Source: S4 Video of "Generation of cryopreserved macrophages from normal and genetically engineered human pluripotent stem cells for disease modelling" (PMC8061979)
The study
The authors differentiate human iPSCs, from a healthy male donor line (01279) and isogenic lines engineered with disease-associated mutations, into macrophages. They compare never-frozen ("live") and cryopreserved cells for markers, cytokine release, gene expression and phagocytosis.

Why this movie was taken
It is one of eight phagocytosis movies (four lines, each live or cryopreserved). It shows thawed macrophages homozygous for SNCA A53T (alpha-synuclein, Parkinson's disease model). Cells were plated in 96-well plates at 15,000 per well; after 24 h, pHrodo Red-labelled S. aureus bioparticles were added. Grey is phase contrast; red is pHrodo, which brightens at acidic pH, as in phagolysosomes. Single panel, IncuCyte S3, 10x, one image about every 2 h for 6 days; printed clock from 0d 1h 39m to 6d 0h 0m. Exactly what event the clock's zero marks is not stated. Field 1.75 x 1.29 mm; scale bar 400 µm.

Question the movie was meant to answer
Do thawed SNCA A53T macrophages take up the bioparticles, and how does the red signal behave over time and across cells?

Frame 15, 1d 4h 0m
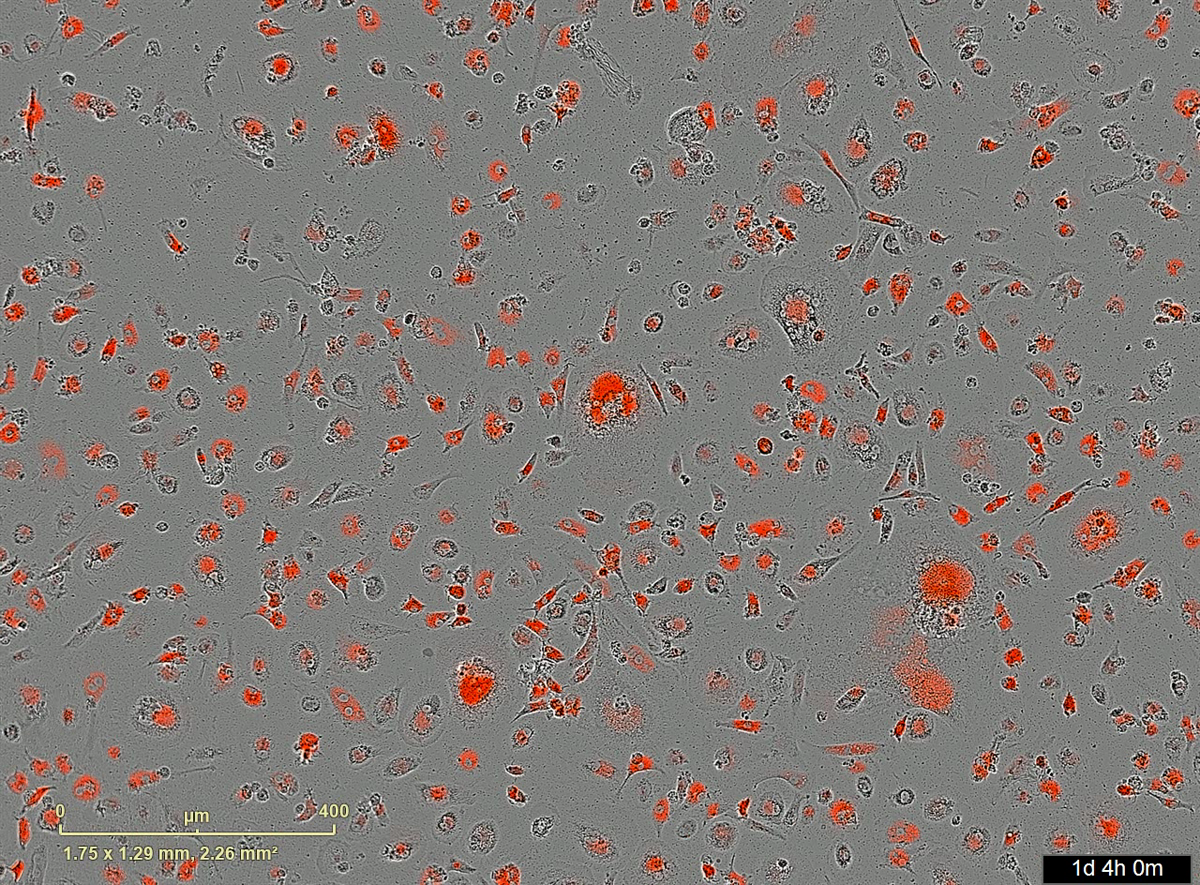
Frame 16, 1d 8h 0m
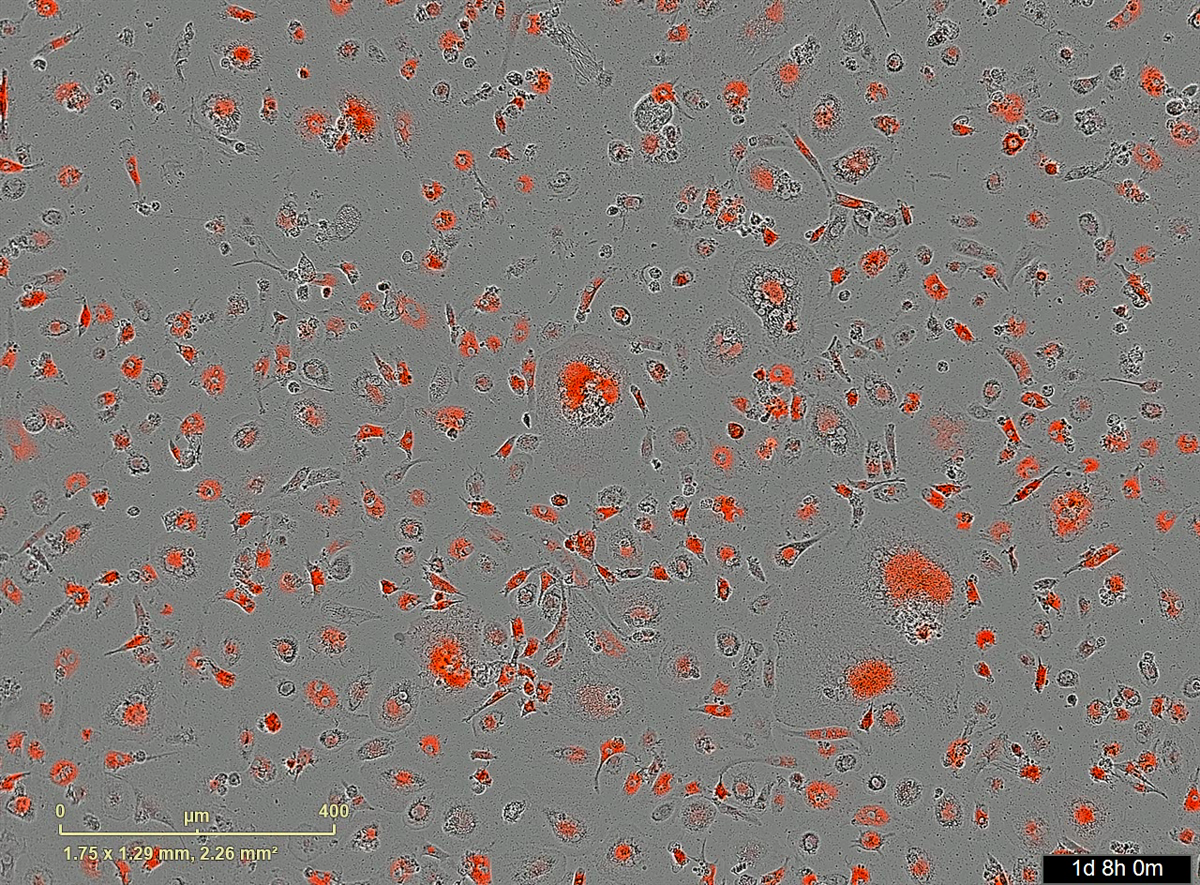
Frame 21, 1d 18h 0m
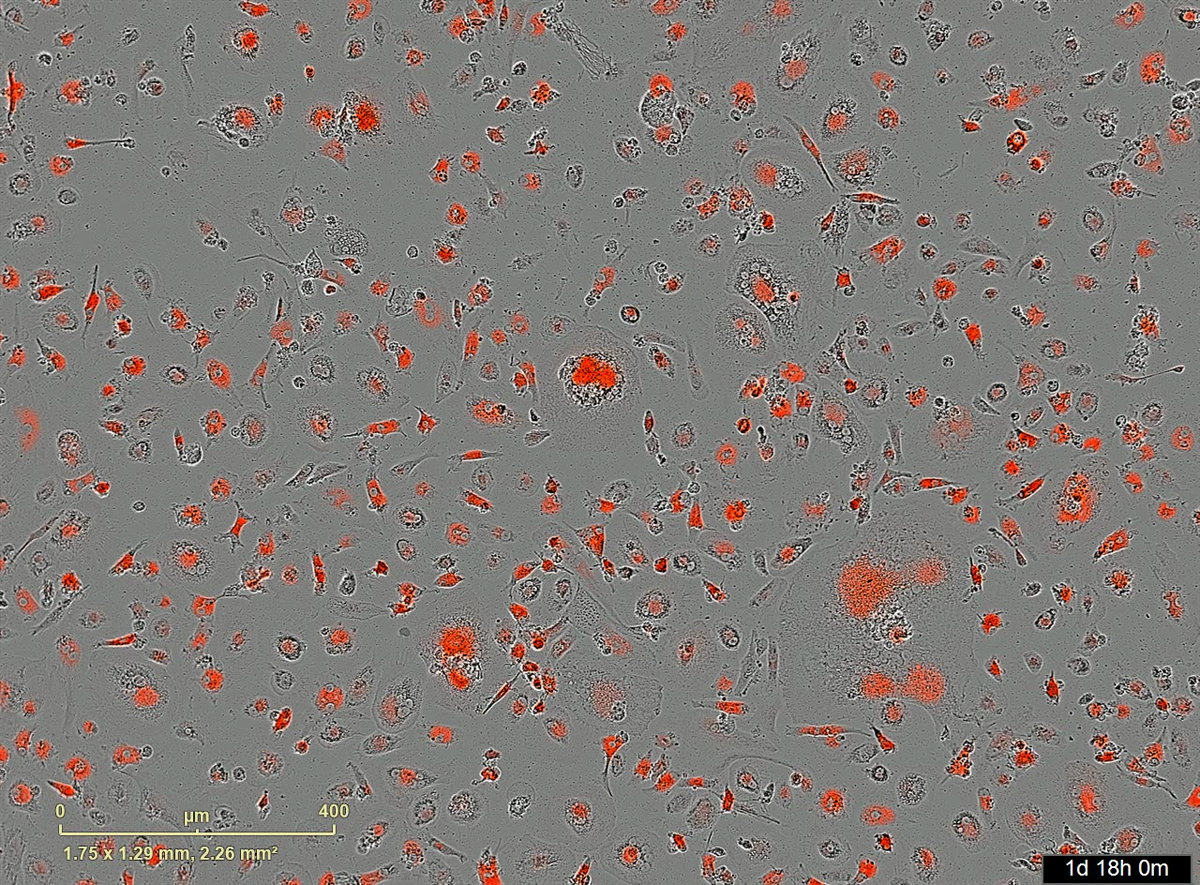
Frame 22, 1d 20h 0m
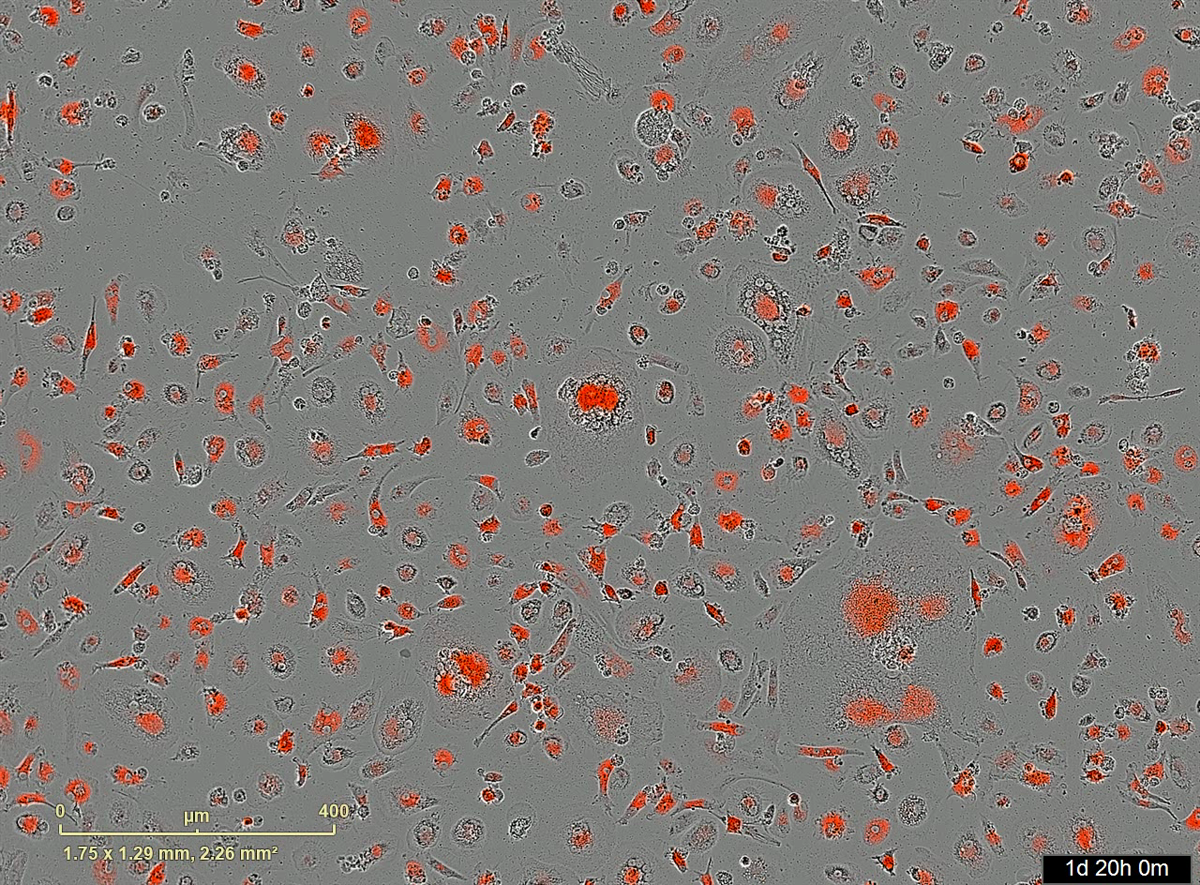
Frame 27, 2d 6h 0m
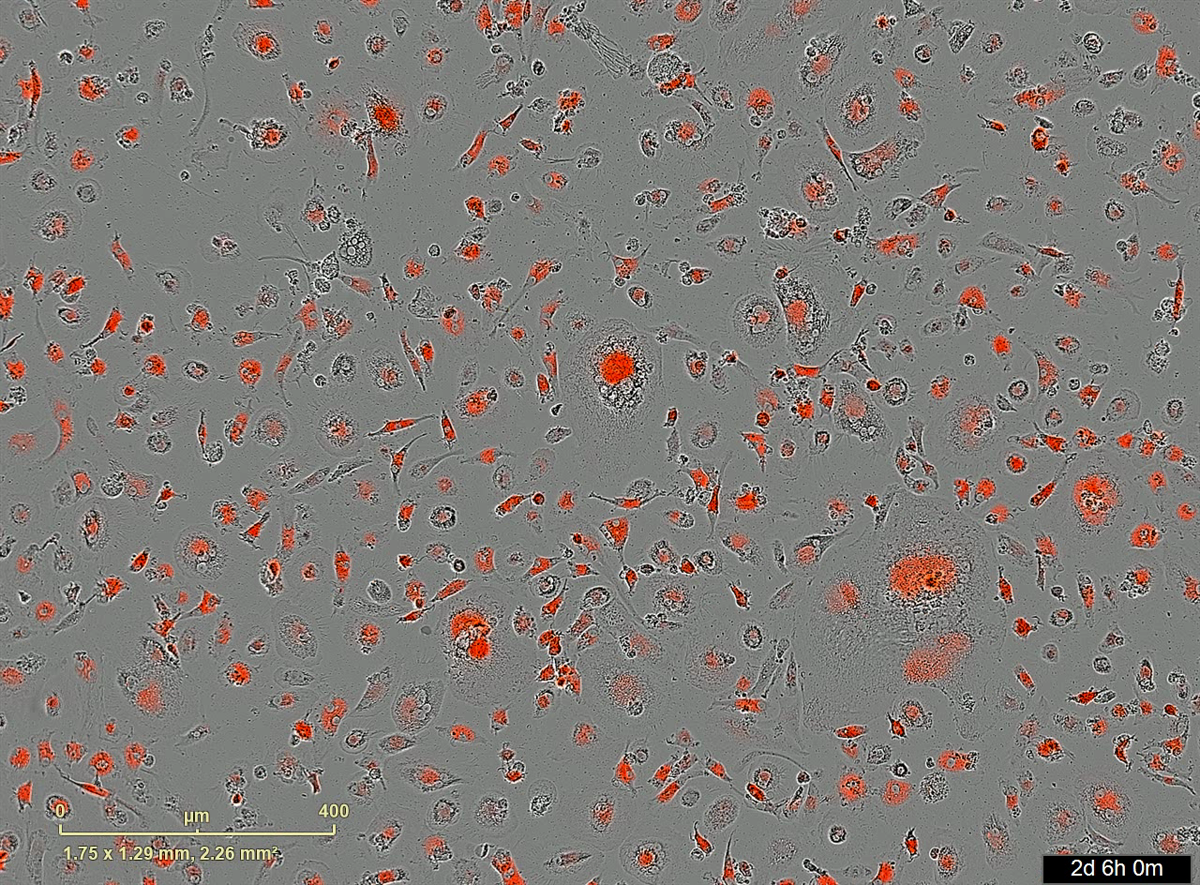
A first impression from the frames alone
A whole group of phagolysosomes travels coherently across one giant. Frames: one of two lower lobes draws into a streak, curves up the sheet's flank, detaches and rounds up beside the upper mass, about 130 µm in roughly 8 h. Established knowledge: motors move single vesicles much faster, so a slow coherent move is not simple one-way motor transport. Inference: nuclei with their microtubule centres may migrate inside a syncytium and drag cargo, or a separate loaded cell may slide beneath the thin sheet.

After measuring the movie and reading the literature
Swallowed cargo moves as a group across giant
In one huge, probably fused macrophage, a patch of swallowed, acidified bacterial particles about 40-50 µm across stretched out of one cargo pool, moved about 145 µm along the cell's side over eight hours, and then faded beside the main pool, which probably absorbed it.

What drives this movement was not tested: there is no nuclear, tubulin or membrane label, and two attempts to detect nuclei automatically failed their positive control. What is seen is one event in one cell.

The movie follows thawed SNCA A53T macrophages that have eaten bacterial particles whose dye glows in acid compartments. On the right lies an exceptionally broad, thin cell, probably a fused giant, with its cargo in a few diffuse pools. After stage jumps are removed, the reader's movement is real. Between frames 23 and 27 one lobe stretches into a streak, keeps a thin bridge to its pool, detaches and moves about 145 µm net in 8 h.

The ending differs from the first reading. The patch does not settle beside the upper pool; it shrinks in frame 28 and is no longer separate in frame 29. From frame 26 to 30, red on the left flank falls by about 44k and in the lower pool by 35k, while the upper pool gains 70k. Absorption fits, but total red swung by 42k between frames 25 and 26, so balance alone cannot prove it. Pools in this giant bridge, split and merge from the first day; in all 23 frames from 50 to 72 one remains.

Could it be a loaded cell creeping over or under the sheet? In frames 23-27 the patch has contrast close to the giant's own lower pool and lower than 84-95% of 222-231 loaded cells, whereas a compact overlying object stands out. It arises from a lobe and leaves a bridge. Against this, a dark dot appears in the patch at frame 28, and some free cells are as faint-edged, so a flat cell is unlikely, not excluded. Many vesicles moving singly, unseen at 2 h sampling, would also fit; the reader's argument from speed is weak. Nucleus-like discs stay with the upper pool and none clearly rides with the patch, so nuclear drag has no direct support.

It occurs in 1 of 2 loaded giants inspected here and in 0 of 5 other movies, where giants carry dimmer red. Nothing about the mutation follows.

The source paper plots total red per image; its phagocytosis figures show no movement within cells. The nearest paper opened, on osteoclasts, reports gathering nuclei, clustered centrosomes, juxtanuclear lysosomes and vesicles moving toward nuclei. What remains new is a bulk phagocytic pool detaching and travelling in a macrophage giant. Nuclear and tubulin dyes at 5 min intervals would decide the mechanism.

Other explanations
1. Separate flat loaded cell sliding over or under the sheet (about 12%). For: a dark compact dot about 10 µm wide appears in the patch at f28, raising inner contrast to the 55th percentile; about 13-32% of free cells have edges at least as faint as the patch, so contrast alone cannot exclude a flat cell. Against: the patch pulls out of a lobe, leaves a bridge, divides its content and then is lost as a separate mass.
2. Vesicles moving singly between centres, looking coherent at 2 h sampling (about 25%; overlaps with the best explanation, since both are inside one cytoplasm). For: single motors are fast enough, and the patch dims and spreads. Against: a compact intermediate patch persists in f25-27.
3. Fading in place, by loss of acidity or digestion, rather than absorption at the end (about 20% for the last step only). For: total red falls over the movie and fluctuates as much as the patch's content. Against: the upper pool rises as the patch falls.
4. Drift, focus or display artefact (under 2%): static neighbours register and saturation is negligible.
5. Two abutting giants (about 5-10%): bridges cross and no internal border is visible.
6. Cytoplasmic flow or sheet contraction pushing cargo: possible, not separable here.

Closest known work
Nearest opened: PMC10681980 (passages). Osteoclasts, which are fused cells of the macrophage lineage: Hoechst time-lapse every 10 min shows nuclei gathering into clusters; centrosomes cluster; Lamp1 is enriched next to nuclei; phase-contrast vesicles move mostly toward nuclei. Same: gathering of centres and lysosomes in a myeloid syncytium. What is left as new: a bulk pool of phagocytic cargo detaching, travelling over 100 µm and joining another, in a cultured macrophage giant.
PMC11175614 (opened, passages): ninein-dependent centriole clusters focus microtubules and dynactin in osteoclasts, with several clusters in larger cells; no moving cargo in the passages read.
PMC4911178 (opened, passages): nuclear clusters in trophoblast syncytia are stable; a contrasting case.
Not opened, abstracts only: PMC4675895 (giant cells take up large complement-coated targets), PMC9986822 and PMC9035892 (giant-cell function and review), PMC5012892 (the pHrodo IncuCyte assay).

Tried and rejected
Nucleus-like disc detection with a synthetic template and with a template from real discs recovered 0-2 discs around the upper pool where several are plain to the eye, so it shows nothing about the patch. Thresholded sums overstated the patch's loss of red and were replaced by threshold-free sums, but noise in the total is as large as the patch's content, so conservation is not proven. The edge-contrast test for a hidden cell favours giant cytoplasm without excluding a flat cell; its f28 value goes against. The automated search for large pools in other movies mixes clumps with giants in S1 and only guides inspection.

